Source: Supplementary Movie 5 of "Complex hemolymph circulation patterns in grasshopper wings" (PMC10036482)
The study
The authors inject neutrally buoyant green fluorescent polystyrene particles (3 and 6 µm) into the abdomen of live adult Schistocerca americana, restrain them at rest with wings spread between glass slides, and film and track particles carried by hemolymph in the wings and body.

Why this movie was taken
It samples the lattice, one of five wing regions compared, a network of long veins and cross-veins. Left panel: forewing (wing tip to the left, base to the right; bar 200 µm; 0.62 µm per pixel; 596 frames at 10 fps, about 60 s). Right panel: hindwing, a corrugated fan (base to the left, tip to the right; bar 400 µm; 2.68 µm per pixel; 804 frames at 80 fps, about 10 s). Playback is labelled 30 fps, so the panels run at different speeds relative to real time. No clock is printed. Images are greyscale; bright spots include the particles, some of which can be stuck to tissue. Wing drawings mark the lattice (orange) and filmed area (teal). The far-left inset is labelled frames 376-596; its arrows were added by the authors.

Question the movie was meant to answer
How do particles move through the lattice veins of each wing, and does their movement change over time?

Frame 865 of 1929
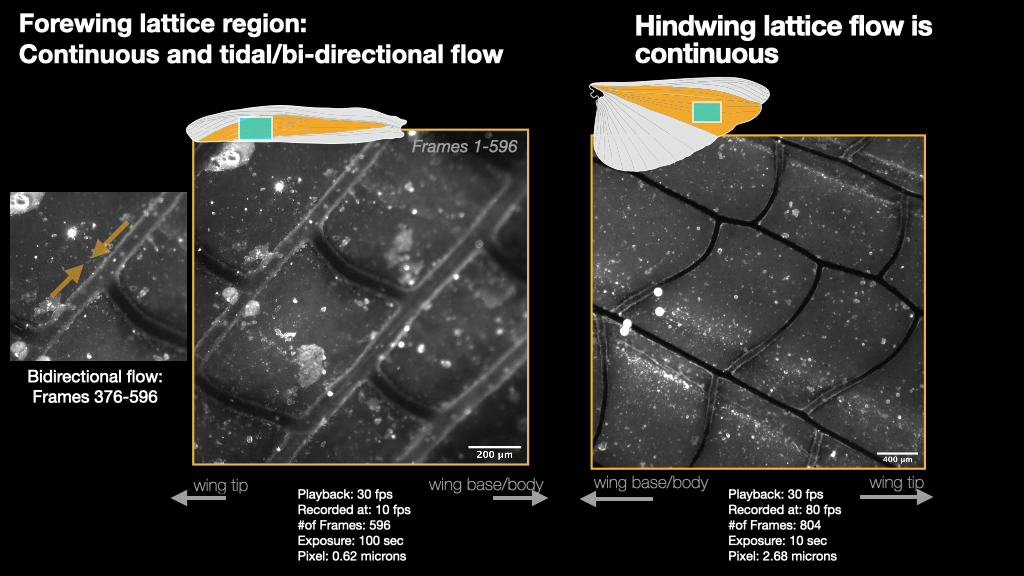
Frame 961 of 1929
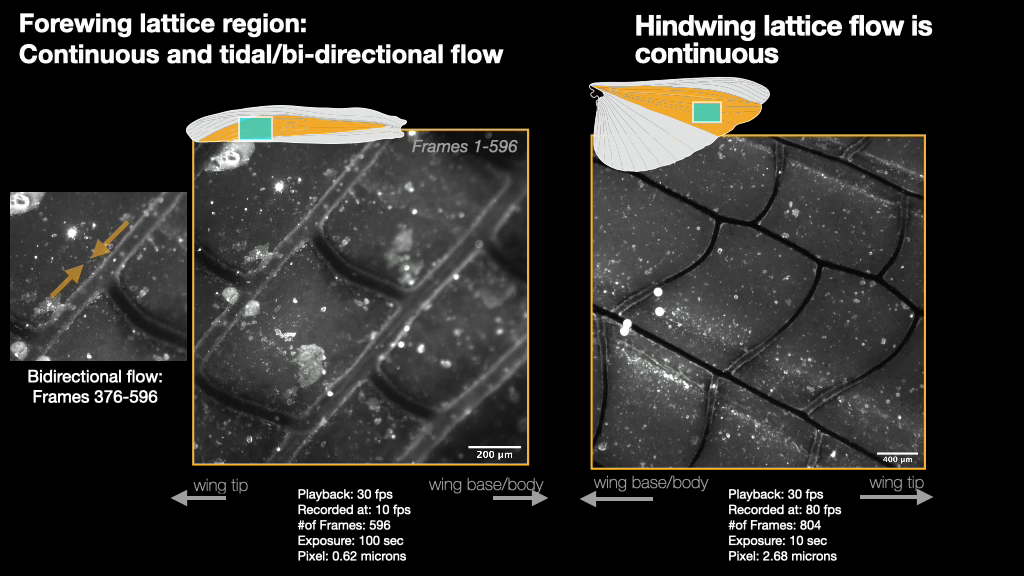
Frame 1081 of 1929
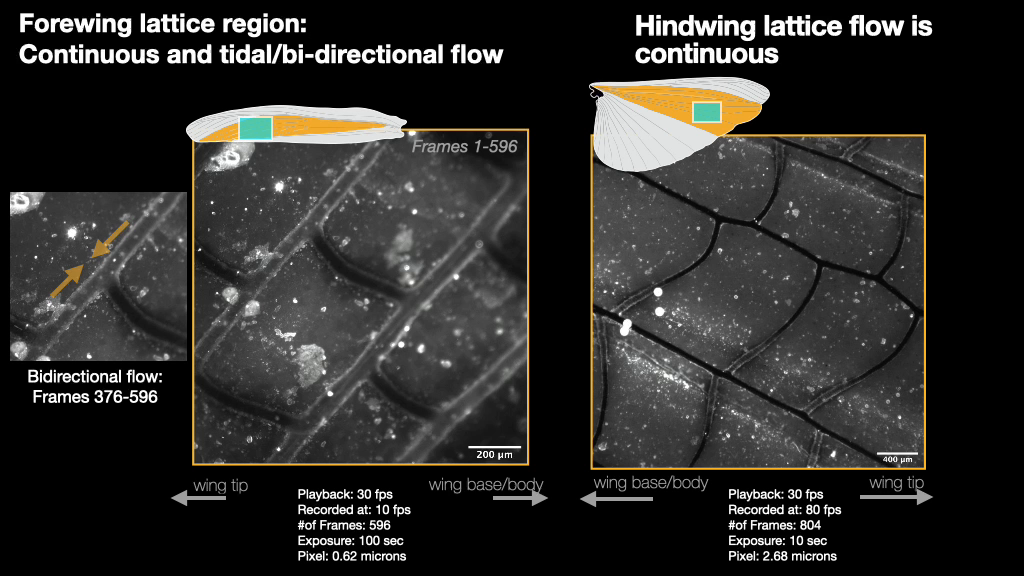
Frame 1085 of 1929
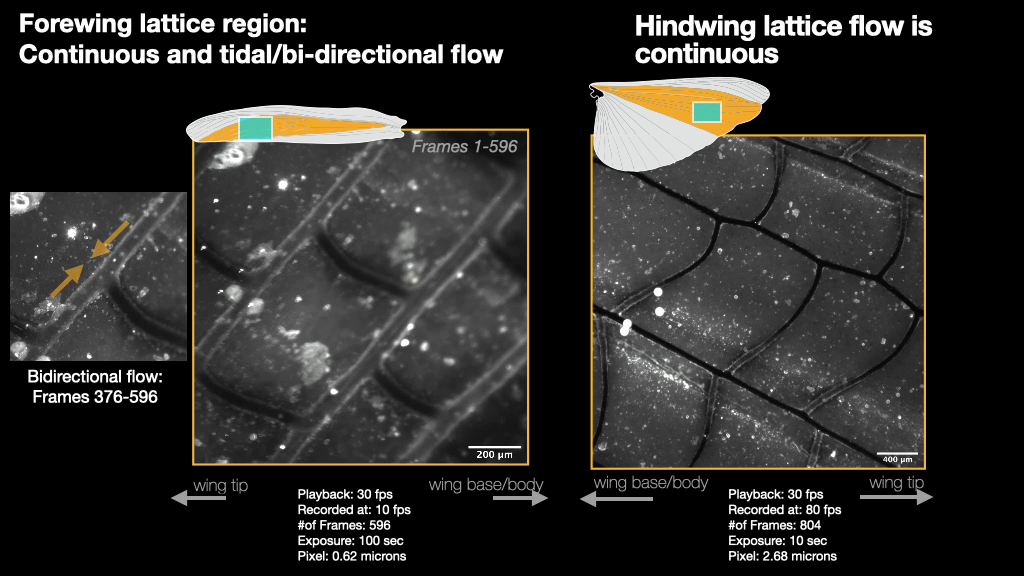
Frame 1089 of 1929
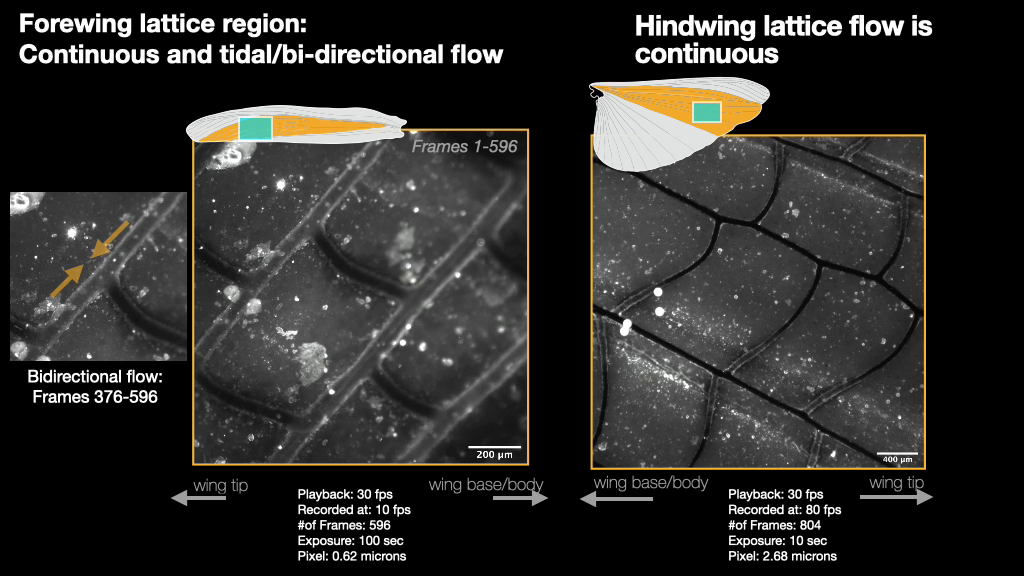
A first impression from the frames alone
An earlier reversal in a different vein, outside the authors' bidirectional window. Seen: particles leaving this junction go tipward at frames 925-957, but baseward from about 1013. The authors mark forewing frames 376-596 as bidirectional, which correspond to about movie frames 1300-1520. This switch falls near forewing frames 33-89, while the first long vein still holds its converging pattern. Inference: reversals may be more widespread than the inset shows and may be staggered from vein to vein, perhaps as a slow shift in the balance point across the mesh.

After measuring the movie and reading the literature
Particles leave one vein fork in opposite directions
At one fork in a grasshopper's forewing veins, one particle went towards the wing tip and the next, seven seconds later, towards the body; two particles cannot show whether the stream divides there or turned round.

A cross-vein in the forewing lattice delivers hemolymph into the trailing-most long vein. The first reader saw particles leave that mouth tipward, then baseward, and proposed an early, staggered reversal. The opposite exits are real. Whether anything reversed cannot be told from this movie.

The deciding tests could not be made. A steady split needs opposite exits at the same time; a reversal needs a particle that turns round, or repeated exits before and after. Only two particles were followed through the junction, one each way, 6.8 s apart. A third was already in the tipward arm when the clip began. None turned round, and none passed later. A search for untagged flow was uninformative. The clip's clock places these events in its first 15 s, before the authors' bidirectional window, and the image is steady there. The same kymographs do catch a particle turning round in the first long vein within the authors' window.

My preferred reading, at about even odds, is a fork that feeds both arms. The cross-vein ran the same way in both passages. Measured speeds nearly balance as a split: inflow 207-272 um/s, arms 142 tipward and 43 baseward, summing to 0.68-0.90 of inflow if areas are equal. If everything had left with the baseward particle, the cross-vein would need about a fifth of the long vein's area, although most projected widths are alike. Depth, lane and simultaneity are unknown, and one width station read much narrower.

Three measurements go against it. At other outflow junctions, 11 of 11 linked passages took the baseward arm only: six here and five in Movie 4. The lane difference between the two particles inside the cross-vein was 0.8 px, of the right sign but resting on one blurred point each. And the second particle was slower upstream, so inflow may have changed. A moving dividing point (about 25%) or a reversal (about 17%) therefore stays open. Movie 6 offered no usable junction. No delay between veins was tested.

The paper already states that hemolymph can take two or more alternative directions at many junctions, citing this movie. None of its five figures plots this junction, nor do the supplements read. Separating lines at T-junctions are described in microchannels (PMC5355999), and network models give direction changes in linking vessels. What remains is one more instance, n = 2, of a reported behaviour. The raw 10 fps recording, or a longer one with more particles, could decide its cause.

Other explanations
1. Moving dividing point or changed split ratio over the 6.8 s (about 25%). For: p3 upstream steps were 6.7-9 px against 17 px for p2 in the same vein stretch, so inflow may have fallen. Against: lane within the vein could do the same; 2 particles cannot separate this from a fixed split. 

2. True reversal of the long vein, the reader's idea (about 17%). For: opposite exits in time order; the authors' own reversal nearby; baseward-only exit at the 11 of 11 other passages makes tipward p1 and p2 the odd ones, as if a tipward phase had just ended. Against: 0 of 3 turn round; outflow with p3 is too small for all the inflow unless the cross-vein is very shallow. 

3. Pulsatile back-and-forth (about 6%). For: the paper gives about 0.35 Hz for this region. Against: p3 runs baseward for about 6 s with no backward step. 

4. Artefact: splice, drift, clock, mislinked track (about 2%). Against: checks. Weakest links are the fast cross-vein steps (p2 933-941, p3 1005-1009), where the automatic linker broke both tracks; they were joined by eye from consecutive detections.

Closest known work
Nearest: PMC10036482 (source; opened by passages, all figures). Same movie; alternative directions at junctions and tidal flow in small veins. Left as new: only that one junction outside the marked window shows opposite exits, n = 2.

PMC5355999 (opened by passages): T-shaped microchannel where a separating line in the parent channel decides which arm flow enters. Same geometry; differs as human red cells in vitro.

PMC11352024 (opened by passages): hydraulic model of fly wing veins; an added cross-vein changes flow direction in one vein. Differs: structures compared in a model, no change in time in the passages read.

PMC9270315 (opened by passages): model of a linking vessel that can flow either way and oscillate. Differs: depends on haematocrit.

PMC8444497 (abstract only): tidal flow in Lepidoptera wing veins.

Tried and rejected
Faint-texture correlation in each arm: responds only to bright particles. Drift and splice checks: not the cause. Hindwing panel as a control for splitting: no junction with two followed exits. Lane comparison inside the cross-vein: 0.8 px, right sign, too few points. Movie 4 and the other junction here as controls for splitting: 11 of 11 one-way, against a general splitting rule. Inset: labelled forewing 376-596 and played at about movie 1585-1785, so it does not cover this time.

